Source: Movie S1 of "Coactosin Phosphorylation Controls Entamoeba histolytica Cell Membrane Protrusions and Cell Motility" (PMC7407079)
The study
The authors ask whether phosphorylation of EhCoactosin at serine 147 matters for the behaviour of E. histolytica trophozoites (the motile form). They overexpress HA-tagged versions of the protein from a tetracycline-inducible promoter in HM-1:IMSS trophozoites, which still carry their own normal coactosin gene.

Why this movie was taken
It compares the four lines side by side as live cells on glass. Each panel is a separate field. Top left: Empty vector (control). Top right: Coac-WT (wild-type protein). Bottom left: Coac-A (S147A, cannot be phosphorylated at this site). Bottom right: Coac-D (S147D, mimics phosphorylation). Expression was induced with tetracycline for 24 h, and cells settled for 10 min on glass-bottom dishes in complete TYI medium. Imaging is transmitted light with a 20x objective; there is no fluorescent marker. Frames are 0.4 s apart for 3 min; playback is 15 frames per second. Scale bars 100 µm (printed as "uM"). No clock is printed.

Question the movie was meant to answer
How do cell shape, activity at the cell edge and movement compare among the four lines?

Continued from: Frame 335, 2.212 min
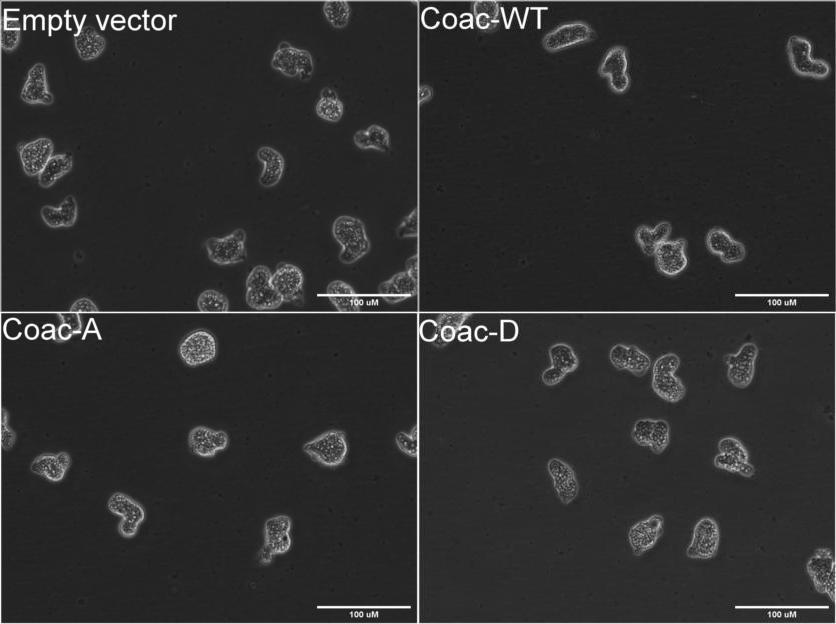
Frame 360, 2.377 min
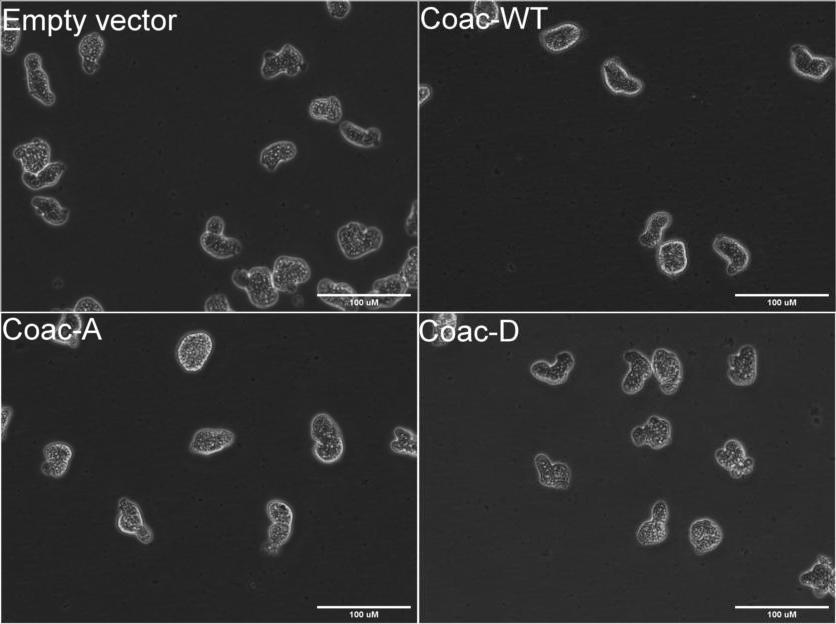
Several cortical sites can fail almost at once, and the lobe that takes up endoplasm first sets the new axis. The right-hand Coac-A trophozoite draws in its pointed end while clear blebs appear in a cluster near its upper edge. After about five seconds one swells, then fills with granules in under two seconds, making a long, two-lobed body. The shared pressure probably drained through the widest opening, sparing the others.

The top Coac-A cell aborts again: a small bleb and then a broader bulge on the opposite side are each resorbed within seconds, leaving an oval in place. It is therefore repeatedly testing its cortex, not resting quietly. The lowest fills a new terminal lobe but still trails its pale remnant.

Control cells bleb and fill as quickly. The forked Coac-WT cell resolves into one bent axis beside its stationary partner. One Coac-D cell fills a necked bleb in about three seconds; another rounds, then forks. Rapid filling thus occurs in Coac-A, Coac-D and control cells.

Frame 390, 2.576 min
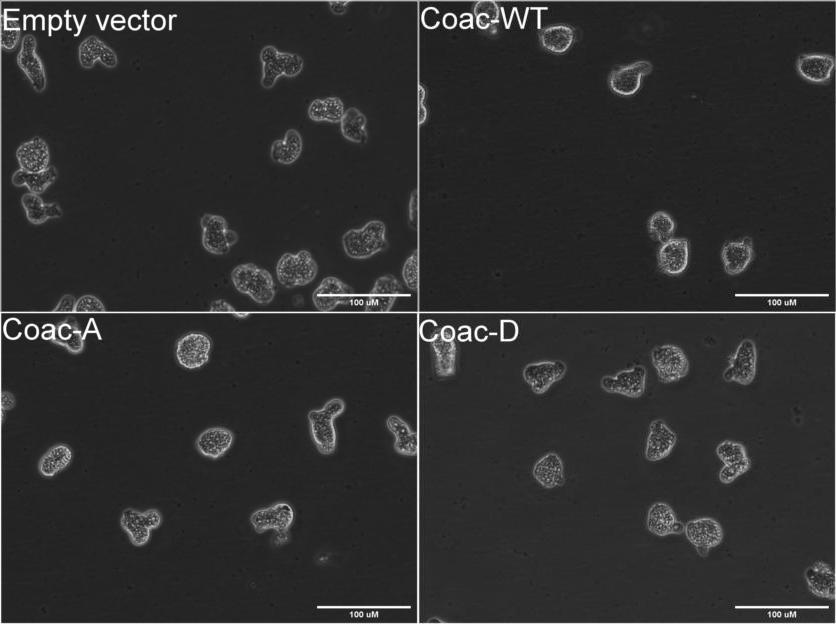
The trophozoites rebuild a continuous cortex between breaches, and that reset can take only a few seconds. The right-hand Coac-A cell merges its two lobes into one smooth axis within about two seconds and holds it for several more. A clear bleb then bursts from its leading end and lengthens into a narrow lobe. This fresh break lies near the old front, so the cell keeps its direction, perhaps because the cortex there is youngest and weakest. The lowest Coac-A cell instead blebs from its flank, fills the lobe in about six seconds and turns roughly a right angle, its pale remnant still trailing. The top one stays round.

All the Coac-WT cells fully in view become more compact, though one then extends a narrow lobe and another buds a small bleb. With so few cells, this could be coincidence. Several control cells stay branched, while Coac-D cells both smooth and bleb, one toward its neighbour.

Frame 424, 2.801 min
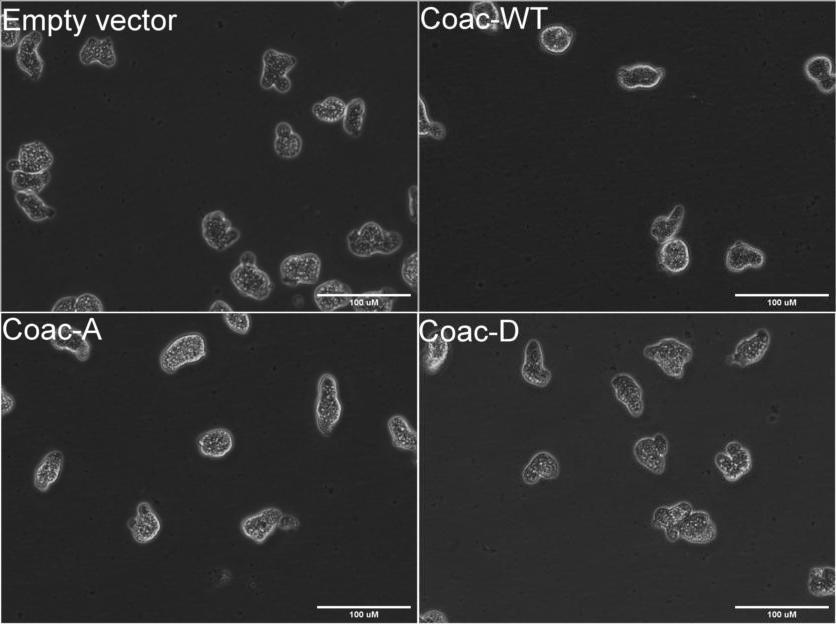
A trophozoite gains ground when successive breaches fall at the same end, as the right-hand Coac-A cell shows. Its narrow lobe fills within about two seconds and the rear tapers. After a pause of several seconds, a clear cap bulges from the same front, which then fills, so the cell advances roughly 25–30 µm. Probably myosin keeps squeezing the rear while the youngest cortex, at the front, fails again.

The top Coac-A cell ends its run of abortive breaks: it pushes out a broad, granular end within about four seconds and stays elongated, perhaps because new actin stabilised this one. The central cell barely moves. The lowest pours away from its pale remnant, which now trails behind it.

The shared compactness of Coac-WT cells was brief: one absorbs its narrow lobe and elongates, others bud, and one of the paired cells extends a lobe beside its round partner. Control cells bud new blebs. One Coac-D cell swings its axis, and another presses its lobes against its neighbour. Breach placement varies within lines too.

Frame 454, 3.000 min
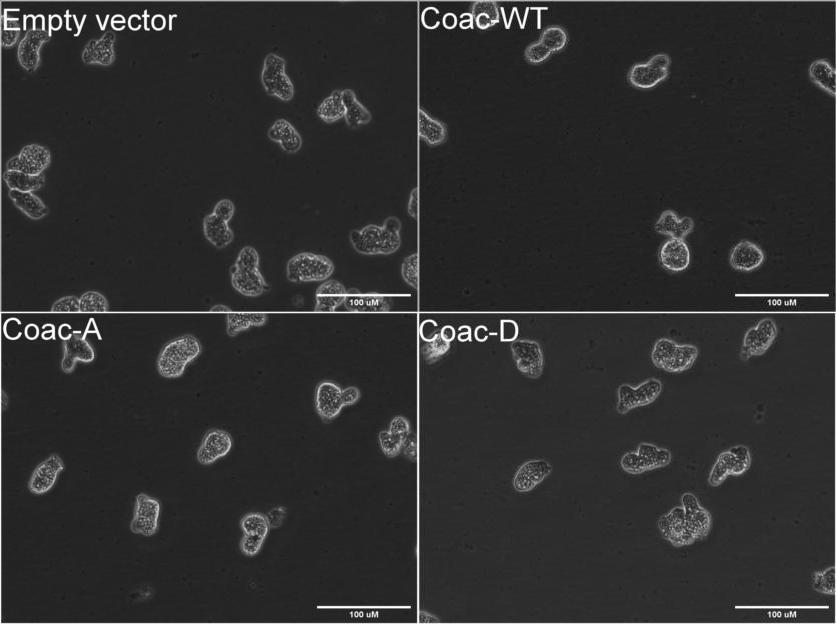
Directional persistence depends on where the cortex fails next, and the right-hand Coac-A trophozoite now loses it. It shortens as its tapered rear draws in, then a bleb breaks from its flank rather than its front, grows onto a neck within about two seconds and begins taking up granules. My suggestion that the youngest front cortex is weakest therefore holds only sometimes; local adhesion or membrane attachment may also decide.

The central Coac-A cell ends its pause with a broad, granular extension. The lowest rounds, then pushes out a new lobe while still attached to its pale remnant, whereas the top one keeps its elongated axis.

Two Coac-D cells that had met through their lobes pack into one rounded mass over about eight seconds, until part of the boundary between them is no longer visible. A clear bleb then breaks from its upper edge and fills with granules. They probably overlap or adhere closely; fusion cannot be judged without a membrane marker.

A round Coac-WT cell blebs and fills into a dumbbell within about eight seconds, while the isolated one rounds up and the stationary partner still does not protrude. Control and other Coac-D cells both absorb lobes and form new ones, so all four lines retain the full bleb cycle.

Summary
Trophozoites move through repeated breaches in a pressurised actin-myosin cortex. From 0.000 min, attached, lobed cells in all four lines bleb, and granular endoplasm flows into some blebs, turning them into a new cell axis. A Coac-A cell completes this within about eight seconds near 0.4 min, and another in about six near 1.2 min. A bleb can also be taken back after granules enter, as in a Coac-WT cell near 1.2 min. Some cells round up between breaches: a Coac-WT cell stays oval until about 0.7 min, and the top Coac-A cell pauses, aborts several bulges between 2.0 and 2.4 min, then elongates near 2.8 min. When successive breaches fall at one end, the cell gains ground (right-hand Coac-A cell, 2.6–2.8 min, about 27 µm). A flank breach breaks that run at 3.0 min. Cortical tearing, myosin squeezing and actin repair are inferred; none is labelled here.

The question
The movie answers this partly. All four lines bleb, retract, round and change direction. Coac-D cells rework their outlines fastest: over 4 s, about 25% of a cell's area changes, against about 18% in control and 15% in Coac-WT. Coac-A, at about 22%, overlaps Coac-D. Yet net displacement over 30 s is alike, with medians of 20–26 µm in every line. In Coac-D, then, extra edge activity does not buy extra ground, which suggests poorly coordinated protrusion. This is a hint: each line is one field of few cells, image contrast differs between fields, clustered cells could not be measured, and a drifting control cell is not crawling. Overall shape does not separate the lines, and three minutes on glass cannot rank motility. Protrusion counts and longer tracks are needed.

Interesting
1. The lowest Coac-A cell trails a pale appendage throughout. It refills with granules near 1.5 min, then shrinks to a crumpled tail by 1.6 min and is pale again at 2.8–3.0 min. It is thus connected to the cytoplasm, and a uroid (the rear membrane-collecting region) is likelier than a dead fragment. Confidence is high that it persists, moderate on identity. Image membrane dye, F-actin and myosin II, and count it across lines.

2. The top Coac-A cell makes repeated abortive bulges before one commits. Its cortex may reseal quickly unless flow passes a threshold. Confidence is moderate for the sequence, low for the cause. Pair a live actin reporter with mild myosin inhibition or osmotic changes, and measure the fraction of blebs that commit.

3. Cells make lasting contacts. In the lower Coac-WT pair, a cell that crawled in from the field edge meets the quiet cell at about 0.88 min and stays against it to the end, so this is adhesion, not unfinished division. The rounder partner was already quiet before contact, so contact need not explain its calm. Two Coac-D cells pack into one mass by 3.0 min; fusion cannot be judged. Compare bleb rates before and after contact, with galactose to block lectin adhesion.

